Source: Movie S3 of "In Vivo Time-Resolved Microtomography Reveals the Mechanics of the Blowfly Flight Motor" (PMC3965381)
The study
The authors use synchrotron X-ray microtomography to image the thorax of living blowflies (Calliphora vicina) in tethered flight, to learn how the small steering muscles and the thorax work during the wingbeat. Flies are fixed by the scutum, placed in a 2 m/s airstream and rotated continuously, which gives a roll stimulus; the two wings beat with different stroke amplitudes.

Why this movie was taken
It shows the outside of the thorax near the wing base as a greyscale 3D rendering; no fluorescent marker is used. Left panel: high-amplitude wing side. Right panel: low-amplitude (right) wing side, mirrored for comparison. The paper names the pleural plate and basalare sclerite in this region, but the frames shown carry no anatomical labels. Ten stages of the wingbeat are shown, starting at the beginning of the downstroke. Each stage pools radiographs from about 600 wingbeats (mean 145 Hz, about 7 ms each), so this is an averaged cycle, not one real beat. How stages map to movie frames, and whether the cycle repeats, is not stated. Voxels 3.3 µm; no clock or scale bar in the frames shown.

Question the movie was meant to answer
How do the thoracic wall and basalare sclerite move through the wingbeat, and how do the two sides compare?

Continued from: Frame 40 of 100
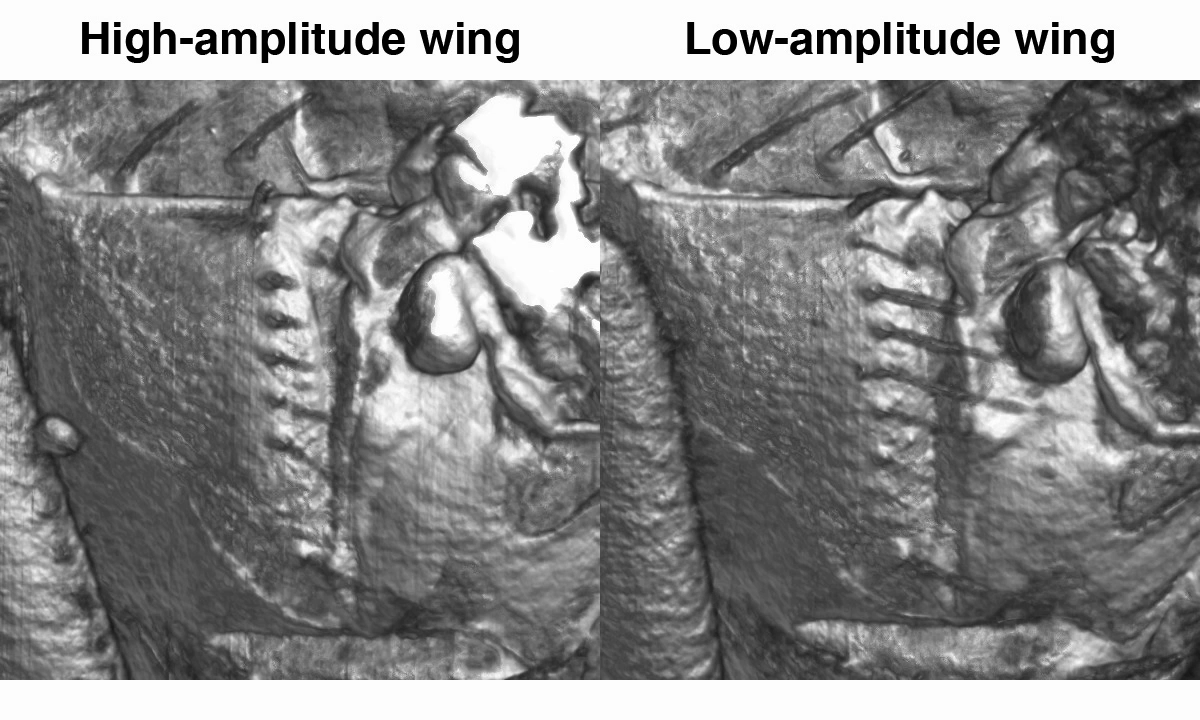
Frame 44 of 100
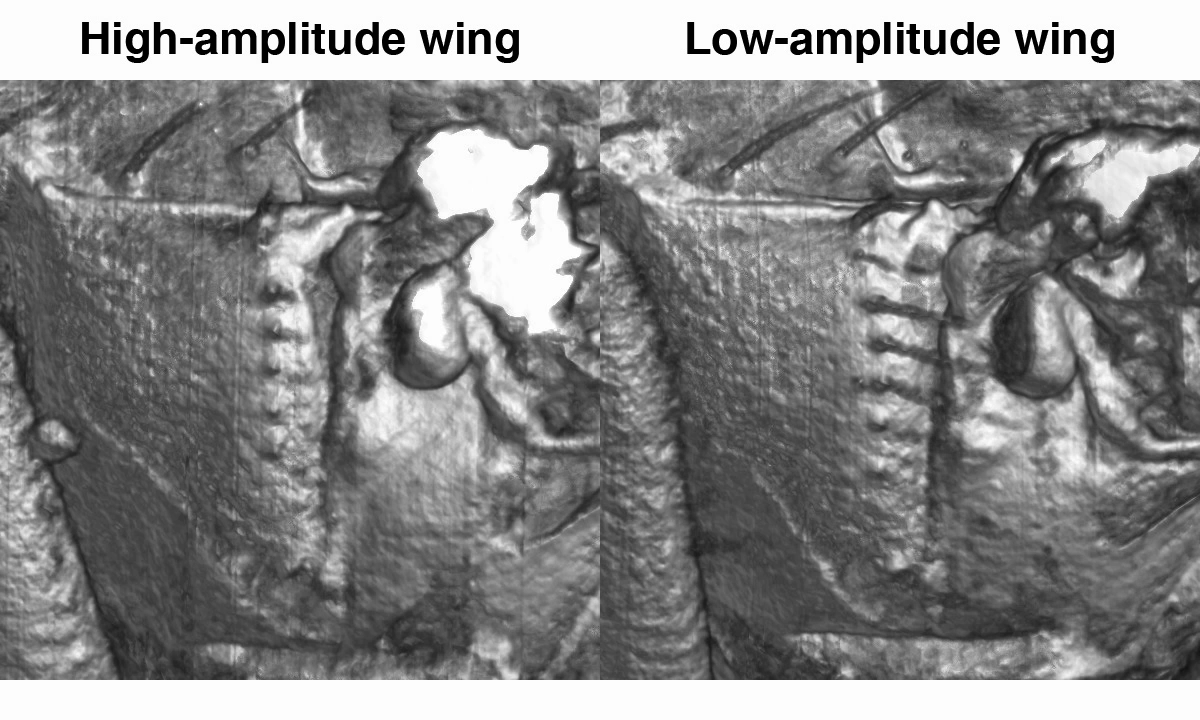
The flight motor completes its upstroke recovery, pauses and begins a new downstroke-like compression. Both ampulla-like bulbs rise slightly and hold for about a step. Over the last two steps they sink and move forward, faster at the end, as expected if stretched dorsal longitudinal muscles are developing delayed force.

The two hinges handle the pause differently. The high-amplitude hinge keeps almost the same pose through it, then rearranges as the wall starts down. The low-amplitude hinge folds change while its bulb is still almost stationary, as they seemed to at the opposite turnaround. The low-amplitude wing may therefore reverse sooner, perhaps because its smaller stroke ends earlier, but wing position is not visible and blank patches shift over both hinges.

In the last step both basalares advance roughly as far as their bulbs, and the high-amplitude one loses its hook as the wall speeds up. This is the same averaged cycle replayed.

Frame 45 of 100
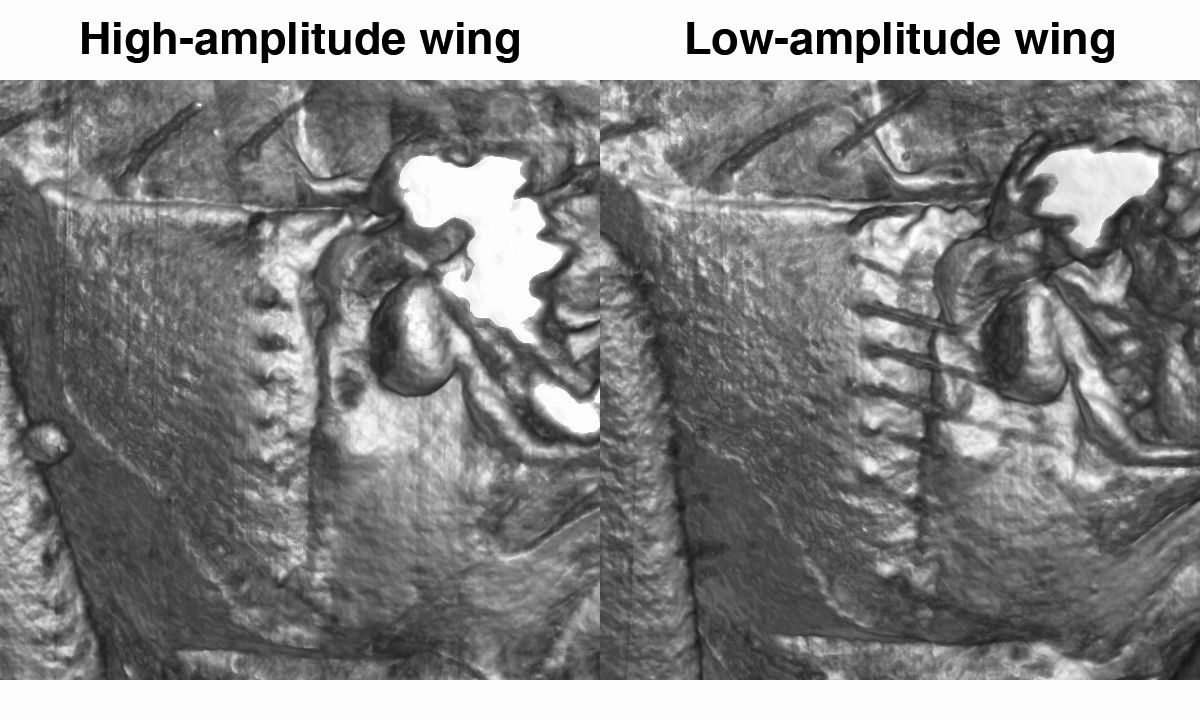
The downstroke-like compression continues, probably with the dorsal longitudinal muscles still shortening, and the high-amplitude wall again advances further. Its cleft and ampulla-like bulb move forward about half as far again as their counterparts, and both bulbs sink a little. The bristle bases sink and move forward too, less than the cleft and least near the scutum, so the plate pivots while the strip in front of the cleft narrows.

The high-amplitude bulb may also be moving inward. Its most prominent face, blank a step ago and probably then outside the rendered volume, is now a complete surface, while a new blank patch opens behind the ridge. Its upper end also gains slightly on its lower end, so the bulb may roll a little as the wing base turns. A shifting rendering limit could mimic this.

The high-amplitude basalare rounds into a lobe, advancing about as far as the bulb; the low-amplitude one also follows its wall. This is a replay of earlier cycles.

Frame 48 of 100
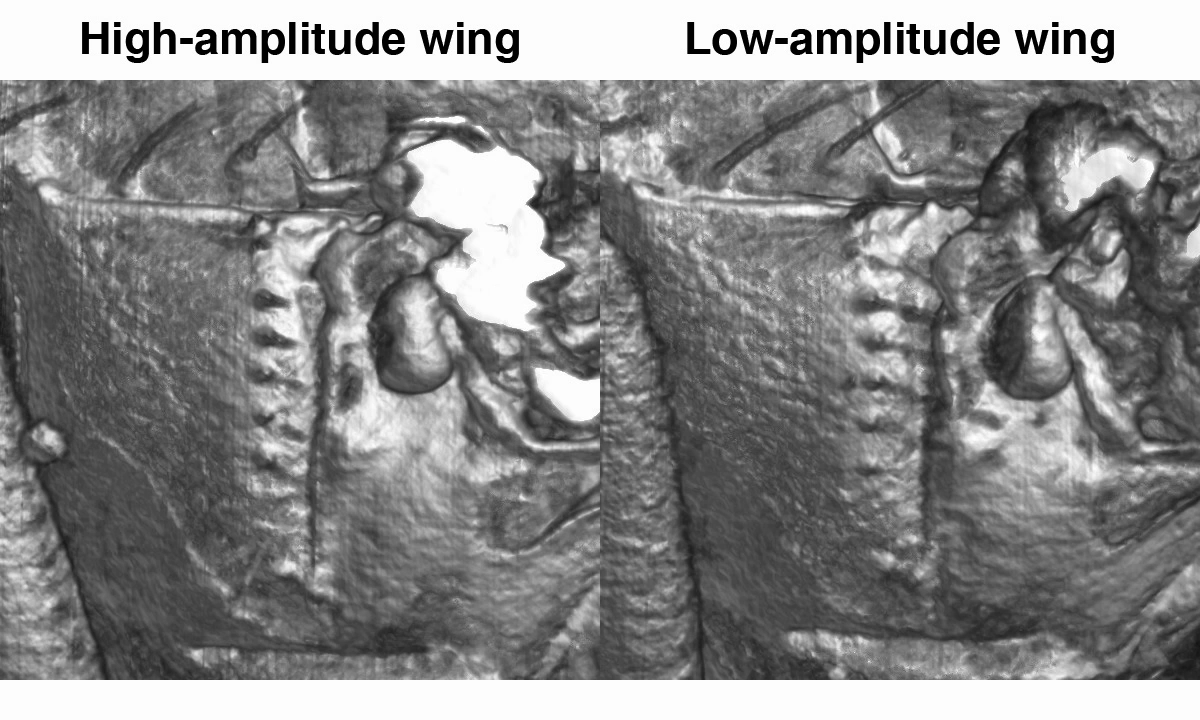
The flight motor reaches the end of its downstroke-like compression and just begins to recover. Both ampulla-like bulbs edge forward, hold for about one step, then start back and slightly up in the last step. The high-amplitude cleft is thinnest at the forward limit, and the low-amplitude cleft broadens again as the wall starts back. Stretched dorsoventral muscles are probably developing delayed force here, with cuticular recoil helping to turn the wall.

The low-amplitude bulb starts back in the same step as its counterpart and about as far. Neither forward nor backward motion of the wall shows a clear timing offset between the sides.

The low-amplitude hinge folds rearrange while its bulb is still advancing or holding. In the last step a dark dome emerges above the bulb as the blank patch shrinks. The wing base may be rotating ahead of the wall, but that side's bristles also shorten abruptly, so altered rendering could contribute. This is another replay.

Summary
The blowfly thorax works as an elastic box. In flies generally, alternating dorsal longitudinal and dorsoventral muscles deform it, while small steering muscles adjust each wing hinge. Only the box's outer wall is visible here. From frames 1 to 5 the side wall first sinks and then swings forward, probably as the dorsal longitudinals shorten. The scutum above is held, but its lower edge is drawn down by about a third to half as much as the ampulla-like bulb. The bristled plate sinks with the wall and pivots, its lower bristles moving forward more than its upper ones; near the hinge, the strip in front of the vertical cleft and the cleft itself narrow to take up the rest. The wall holds near its forward limit, is well into its return by frame 9, and pauses near the top before sinking again by frame 14. Dorsoventral shortening and elastic recoil probably drive the recovery.

The movie replays the same ten averaged stages throughout. If ten frames cover one 7 ms beat, each stage lasts about 0.7 ms, and later cycles are not repeat measurements.

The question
The movie answers this partly. The wall moves down and forward (frames 1, 24, 35), then back and up (48, 10). Over the whole cycle both bulbs sink about equally, but the high-amplitude bulb travels about a third further forward at its lower end and about 60% further at its upper end. The high-amplitude plate also sinks nearly half as far again as the other, whereas the lower pleural edges move forward about equally. Forward travel peaks at the same time on both sides; sinking peaks about a third of a stage earlier on the low-amplitude side, too little to be sure of.

Each probable basalare moves forward and down with its wall and returns with it, further on the high-amplitude side. Its change between hook and lobe is not reliable evidence of rotation: on the high-amplitude side the hook is crisp at both turnarounds and soft in between. Other accounts of this study report mainly dorsoventral basalare motion on the high-amplitude side and rotation on the low-amplitude side, with b1 and b3 oscillations delayed by about a quarter beat there (PMC3965378). The greater vertical basalare travel on the high-amplitude side fits that, but this view does not show the rotation or the muscles. Missing labels, wings and hinge surfaces, and possible differences in viewing angle, leave the cause of the asymmetry unresolved.

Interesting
1. Sinking begins ahead of forward motion. By frame 24 both bulbs have completed two-thirds or more of their descent but less than half of their forward travel. The peaks differ by less than half a stage, so this is a modest lead that mainly shapes the start of the downstroke. The wall may have two deformation modes. Tracking fixed cuticular landmarks in 3D alongside power-muscle length would test it.

2. The high-amplitude bulb may roll slightly as well as translate. Its upper end travels about a sixth further than its lower end, and its outer face leaves and re-enters the rendered volume (10, 24, 35). The rotating wing base may pull on it through flexible cuticle. My confidence is low, because the rendering limit shifts. Cross-sections through the bulb, plotted against wing angle, would show whether it turns.

3. The low-amplitude hinge folds rearrange while the wall is almost still at both turnarounds, whereas the high-amplitude hinge keeps its pose through the upper pause. The smaller wing stroke may end before the wall reverses. My confidence is low, because blank patches hide parts of both hinges. Tracking wing angle against wall position on each side, then reversing the roll direction in the same fly, would separate steering control from fixed left–right differences.

